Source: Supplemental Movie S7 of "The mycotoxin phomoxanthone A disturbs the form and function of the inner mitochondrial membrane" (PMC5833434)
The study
The authors ask how phomoxanthone A (PXA), a fungal compound already known to be toxic to cells, acts on cultured animal cells. Among other assays, they film mitochondria in live cells, including mouse embryonic fibroblasts (MEFs) that lack particular proteins involved in mitochondrial dynamics.

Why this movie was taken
It belongs to a set comparing wild-type and knockout MEFs given PXA, with a wild-type cell given the solvent DMSO as control. This cell lacks both OMA1 and YME1L1, two proteases that cut OPA1, a regulator of inner mitochondrial membrane fusion. It stably expresses mito-DsRed (red), a fluorescent protein located in the mitochondrial matrix. Single panel, one cell, spinning disc confocal with a 60x oil objective, at 37 °C. PXA (10 µM) is added at about 20 s, so only the first frames precede treatment. The printed clock (h:min:s) runs from 0 to about 5 min 1 s; distinct images are roughly 3 s apart, estimated from the frame count. Scale bar 11 µm.

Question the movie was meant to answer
Does the mitochondrial matrix label change in shape or distribution after PXA in a cell without OMA1 and YME1L1, and if so, how and when?

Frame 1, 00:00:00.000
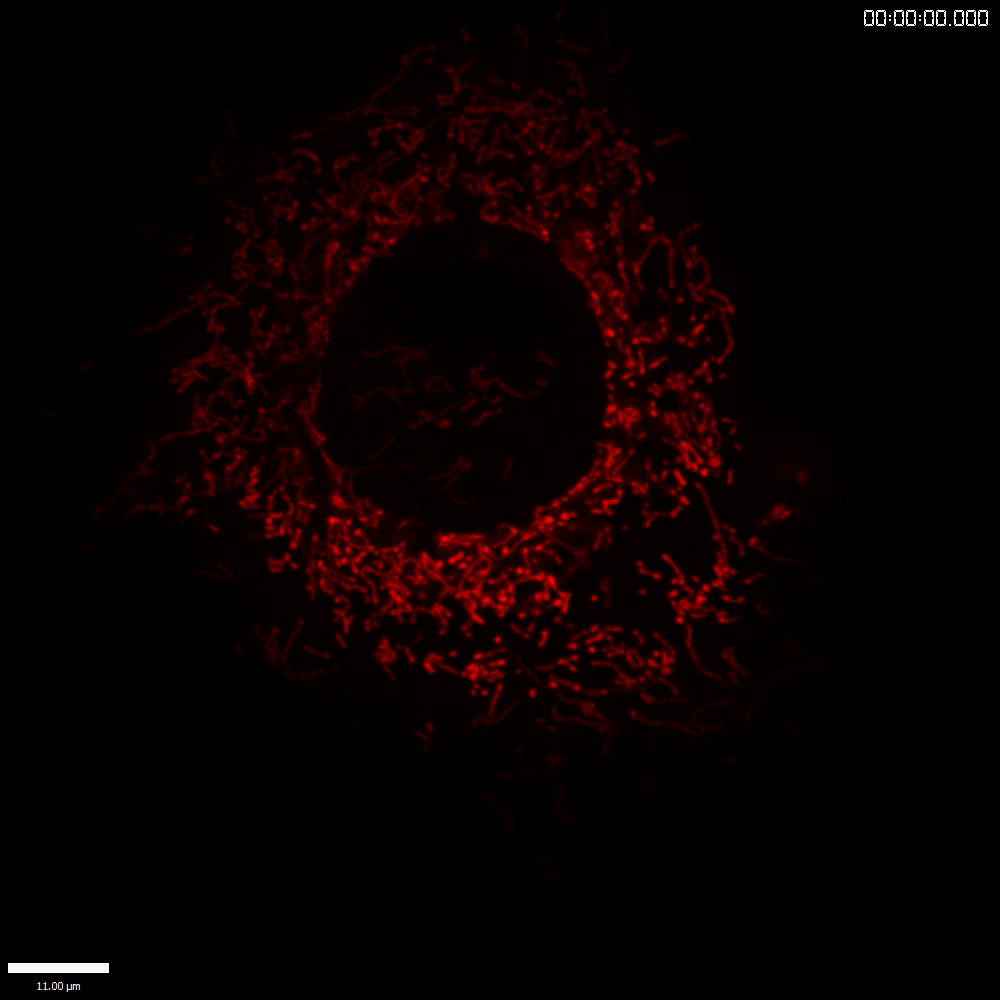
This fibroblast's mitochondria form a population of mostly separate tubules kept in balance by fusion and fission, and mito-DsRed fills their matrix, so the label traces the space enclosed by the inner membrane. It does not show the outer membrane or cristae directly. In mammalian cells generally, mitofusins fuse outer membranes, OPA1 fuses inner membranes and shapes cristae, and DRP1 drives outer-membrane division. OMA1, activated by stress such as loss of membrane potential, and YME1L1 cut long OPA1 into short forms; OMA1 cleavage normally shuts down inner-membrane fusion. Without both proteases, OPA1 should stay long, so the experiment asks whether PXA can still reshape the matrix when this route is missing.

Before PXA, the cell holds a mixed but largely tubular population. Thin, often curved mitochondria extend into the periphery, while shorter rods and dots crowd around the nucleus, especially along one side. Some dots are probably tubules crossing the optical section end-on, so they need not be fragments. The nucleus excludes the label, and the faint tubules across it probably lie above or below. The matrix signal is continuous along many tubules, without widespread swelling or beading, which gives the baseline for judging any response.

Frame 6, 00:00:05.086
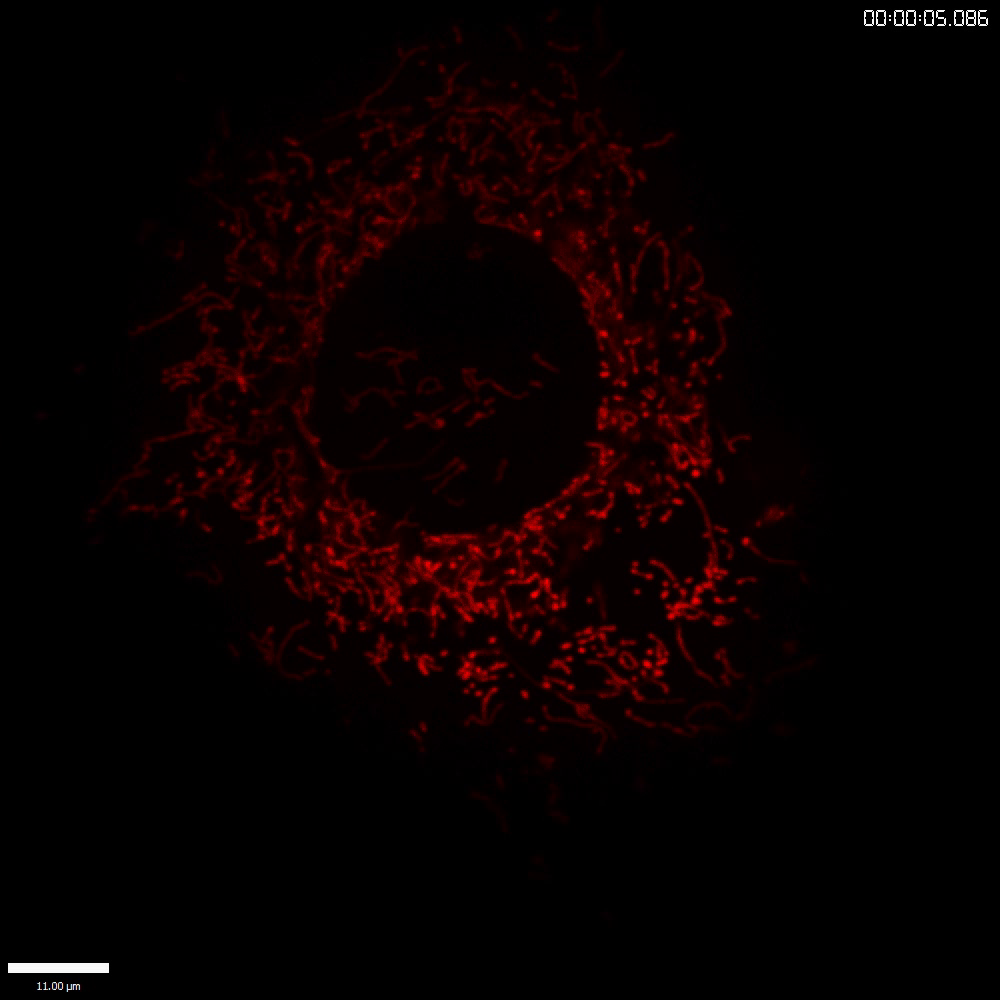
The mitochondria keep their resting architecture over these five seconds, still before PXA, so this interval shows how much the population varies without the drug. Long peripheral tubules, the hairpin-shaped one beside the nucleus and the small loop lying over it all persist with continuous mito-DsRed signal, and the perinuclear rods and dots neither swell nor multiply noticeably.

Short mitochondria in the crowded regions bend and change position slightly, probably through microtubule-based transport and cytoplasmic jostling. Much of the apparent movement is shared by the whole cell, and tubules over the nucleus look sharper, which fits a small drift and focus change better than remodelling. In cultured mammalian cells, an individual mitochondrion typically divides or fuses only every few minutes, so little net change is expected here, and no clear fission or fusion can be identified. A PXA effect would have to exceed this modest motion, with many tubules losing continuity or changing shape together.

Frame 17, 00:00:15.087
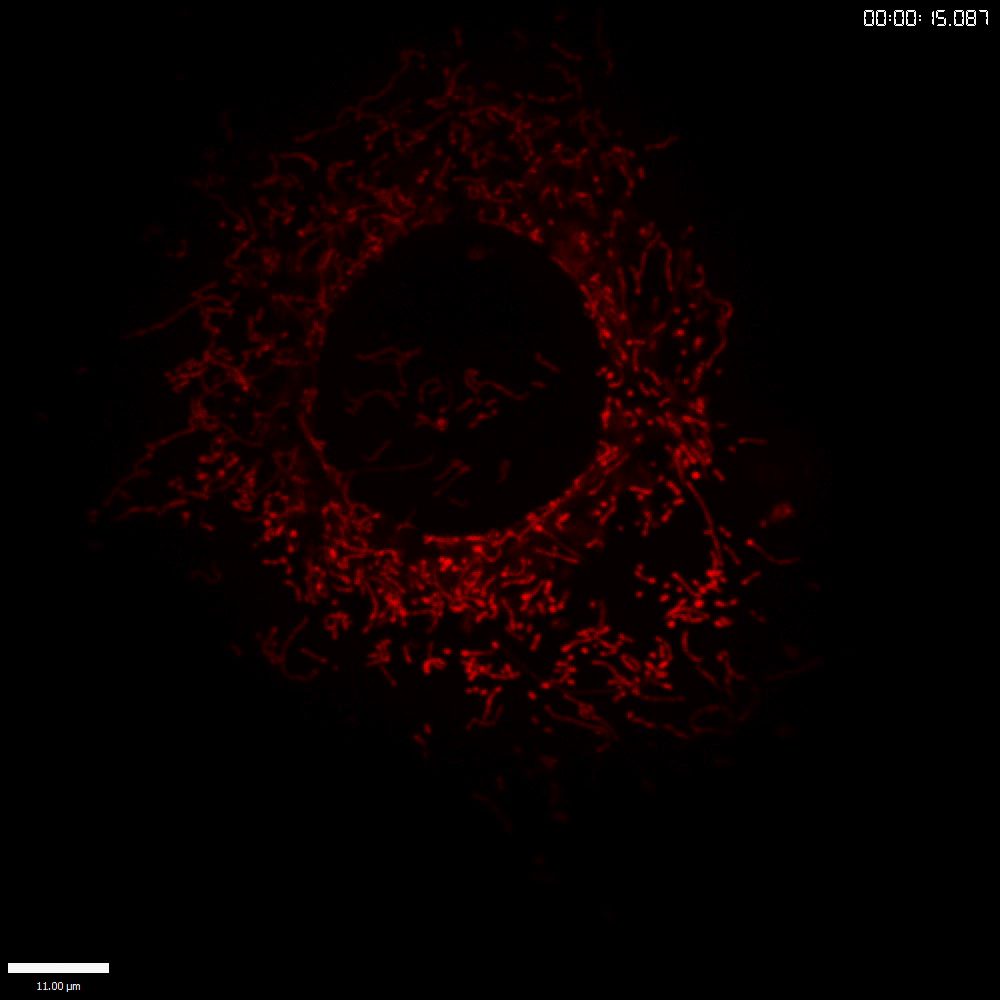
The mitochondria are still moving within their resting architecture, and PXA has not yet been added, so these ten seconds extend the baseline. Rods in the dense region beside the nucleus shift and reorient, and some now lie more clearly along the nuclear edge or point away from it. Motors on microtubules and cytoplasmic flow probably drive this, although slight focus drift also changes which segments are visible.

The loop over the nucleus loosens into a wider curl, and a ring in the outer cluster becomes a narrower, elongated outline. Bending or tilting of the tubules explains both at least as well as fission, since a closed outline in one optical section need not be a closed organelle. Meanwhile, the hairpin and the long peripheral tubules stay thin and continuous, with no general swelling or beading. Individual mitochondria can therefore change outline within seconds without the drug, so only a coordinated change across the cell would point to PXA.

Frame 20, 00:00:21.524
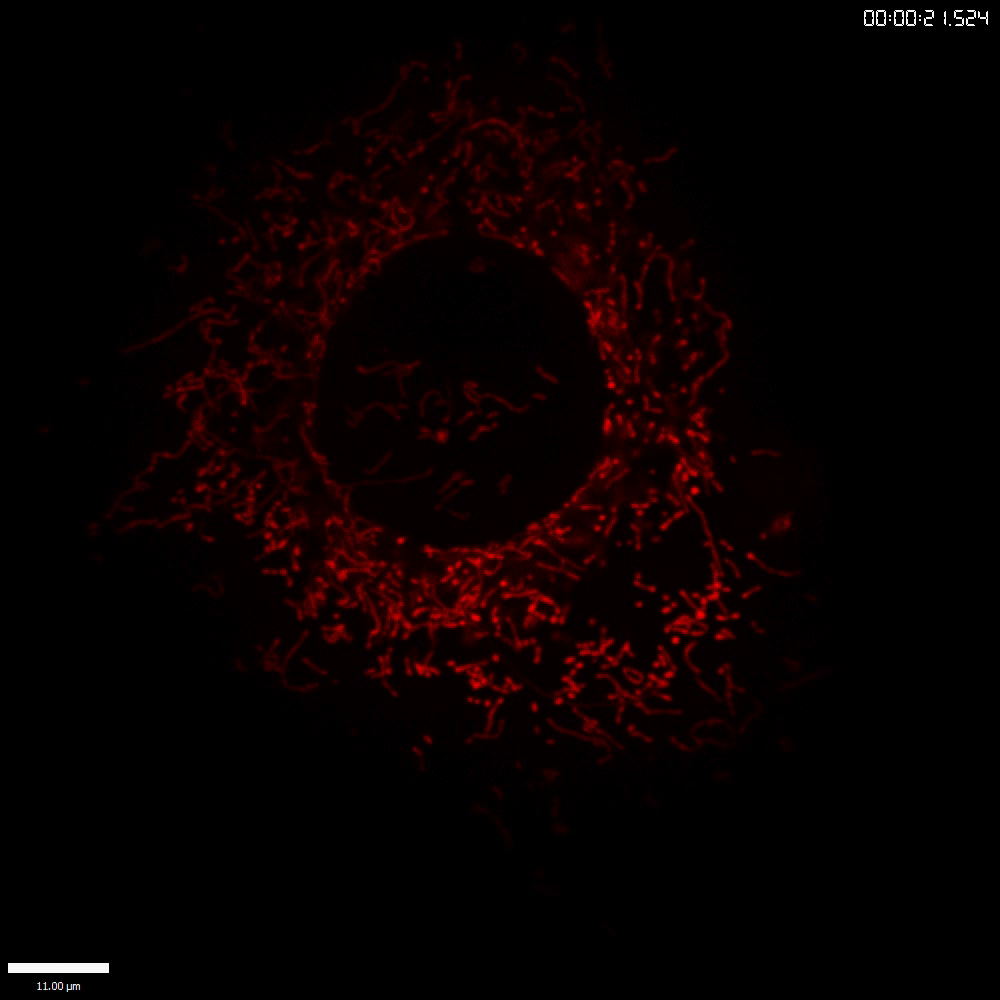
The mitochondria still hold their resting tubular organisation about a second after the nominal PXA addition, so this frame is effectively the zero point for the response. The drug has probably had little time to mix, cross the plasma membrane and reach the organelles. The whole population, together with the nuclear outline, moves by about 1.4 µm in the same direction. Motor-driven transport would not carry every mitochondrion equally, so this is probably movement of the dish or focus, perhaps as the drug was added.

Beyond that common shift, the curl and branched tubules over the nucleus, the hairpin and the long peripheral tubules keep their shapes and continuous matrix signal. Rods beside the nucleus rearrange only as much as before treatment, and the narrow ring in the outer cluster is still clear. No coordinated fragmentation or swelling has begun.

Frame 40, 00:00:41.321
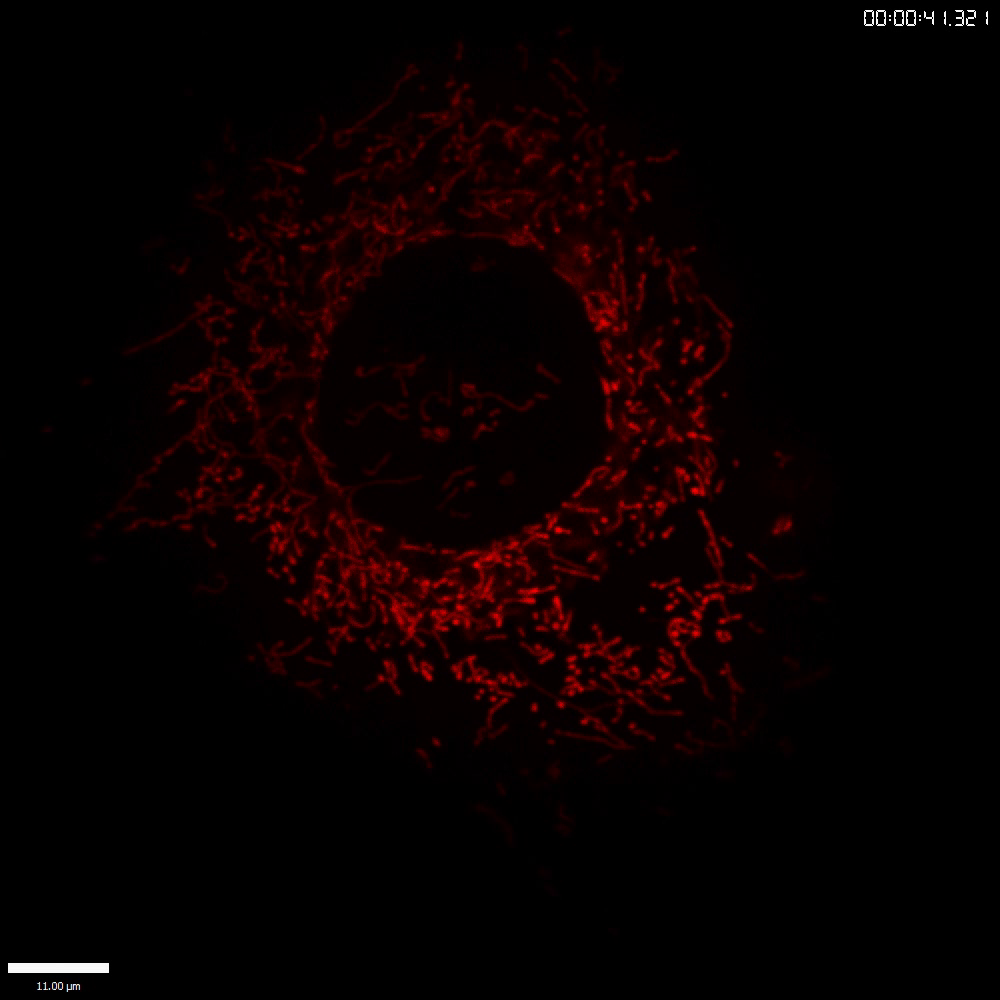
The mitochondria rearrange but keep a mainly tubular matrix about 20 s after the nominal PXA addition, so there is no cell-wide fragmentation yet. The drug may still be mixing and entering, or its first effects may not yet alter matrix shape, which mito-DsRed would miss.

Rods in the dense perinuclear region shift and turn, and several now lie as smooth, elongated segments along the nuclear rim, probably moved by motors and cytoplasmic flow. The hairpin opens at its bend between about 25 and 35 s, while its two arms stay nearly in place, and the long tubule bordering the label-poor pocket loses its visible connection to the cluster nearer the nucleus. Ordinary division would fit the hairpin, since only the bend is lost, but a bend tilting out of the optical section would look the same, and no scission is resolved in images about 5 s apart.

Tubules over the nucleus are a useful comparison: most keep their outlines, while one short rod becomes a blurred spot, probably by turning or leaving focus. Such isolated changes do not amount to a coordinated PXA response.

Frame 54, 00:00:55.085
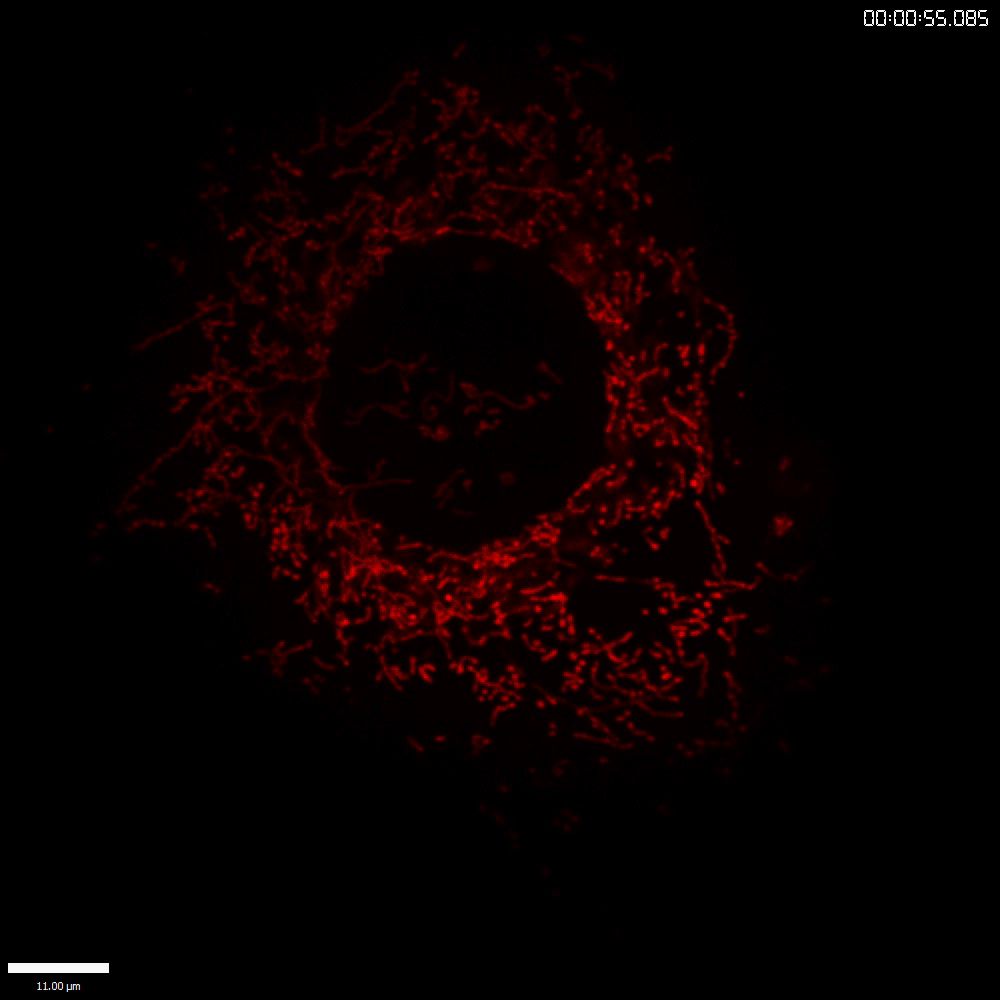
The mitochondrial matrix is starting to break into beads, the first change that exceeds the baseline motion. The long tubule arcing along the cell's outer flank is smooth at 45 s, about 25 s after the nominal PXA addition; it is uneven along its length at 51 s and a string of joined beads at 55 s. The tubule bordering the label-poor pocket turns knobbly over the same seconds, and a small hooked mitochondrion at the far periphery shortens into a pair of dots. The two long tubules still follow their original paths, which argues against simple tilting out of focus.

The response is uneven: most rods along the nuclear rim are still elongated, with at most bumpy outlines, and the tubules over the nucleus and many thin ones on the opposite side keep their shapes. A thin tubule now spans part of the pocket.

Local narrowing of the inner membrane probably pinches the matrix, but mito-DsRed cannot show whether the outer membrane divides too. If PXA is responsible, this onset requires neither OMA1 nor YME1L1, so OPA1 cleavage by them cannot be its cause.

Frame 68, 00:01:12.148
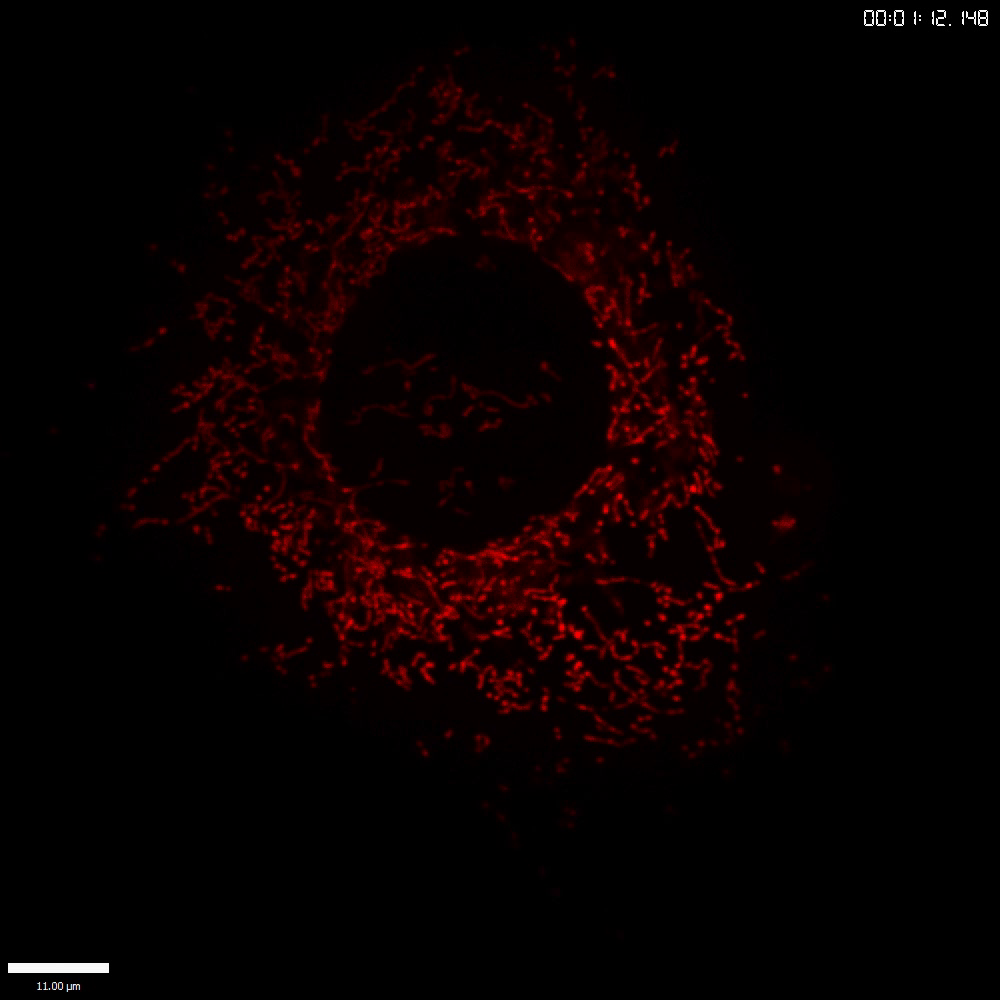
The constriction of the matrix is spreading to mitochondria that were spared at first. On the far side of the nucleus, one long peripheral tubule loses the stretch next to its cluster by about 61 s; the outer stretch is still smooth at 65 s and is a row of dots by 72 s. A second long tubule there becomes a row of dots along its former path over the same interval. The tubule on the outer flank remains a string of beads joined by faint matrix signal. Beads that stay in line suggest narrowing in place, with matrix gathering between pinch points, rather than transport of separate pieces. The label cannot show whether the outer membrane is still continuous.

The response remains uneven. Over the nucleus, a thin tubule reaching in from the rim has become beaded, while the longer ones stay thin and extended, and the one spanning the pocket persists. Many rods along the nuclear rim are also still elongated. There is no general swelling yet. Staggered drug entry or differing sensitivity among mitochondria could both explain the delay.

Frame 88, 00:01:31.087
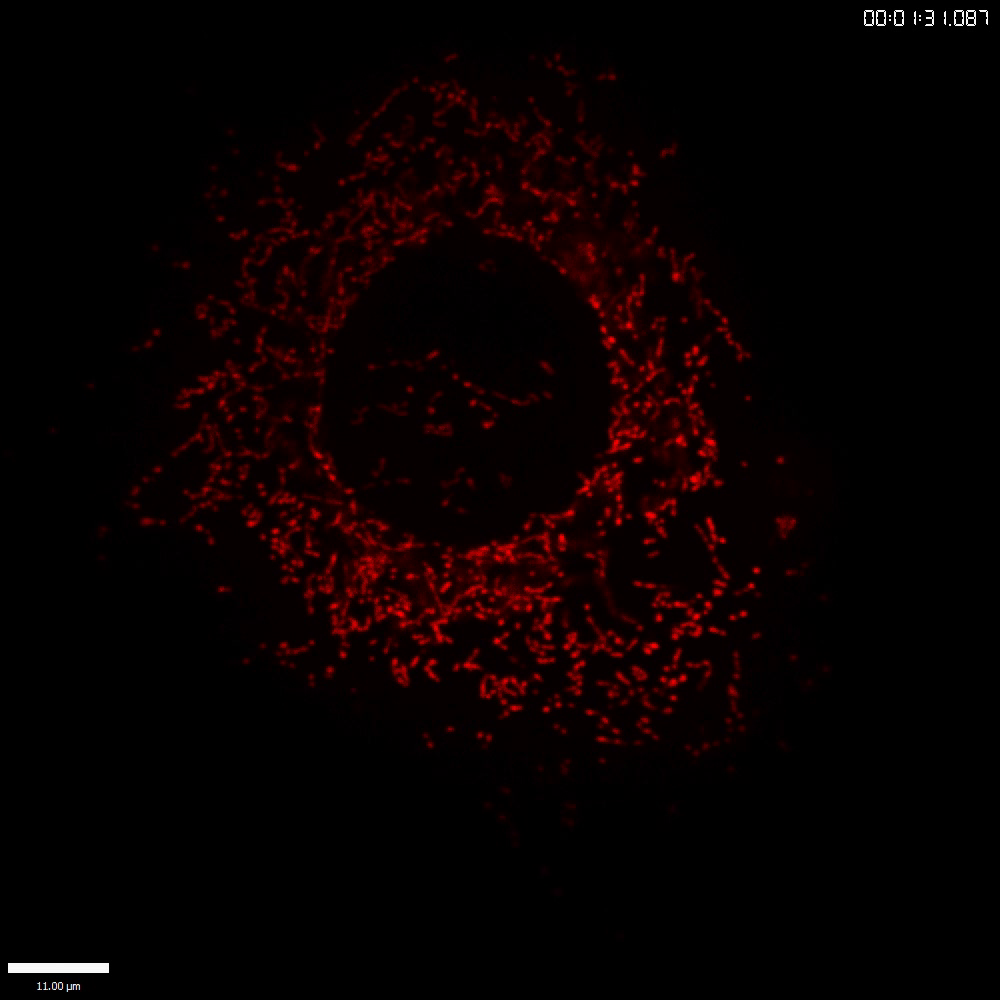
Constriction now reaches mitochondria in every part of the cell about 70 s after the nominal PXA addition, although it is still incomplete. By typical mitochondrial elongation, the population is roughly halfway from its tubular start to round bodies. Over the nucleus, the longest tubule is thin and continuous at 72 s and beaded at one end by 81 s; at 91 s separate dots lead into a still-joined, wavy stretch along the same path. The thinner branched tubule beside it is already a row of dots. Many rods along the nuclear rim are becoming beaded for the first time. The tubule spanning the pocket has been reduced to a short segment by 81 s, through division, retraction or tilting out of the section.

A thin, curved tubule coming into view along the pocket's nuclear side is still smooth at 91 s, so some mitochondria remain unconstricted. Narrowing at several sites along one tubule within about 20 s is unlike ordinary division, which usually cuts at one place. A disturbance acting along the whole inner membrane, perhaps of its ion balance, is plausible, but mito-DsRed reports neither potential nor DRP1. The beads remain small and roughly in place, without general matrix swelling.

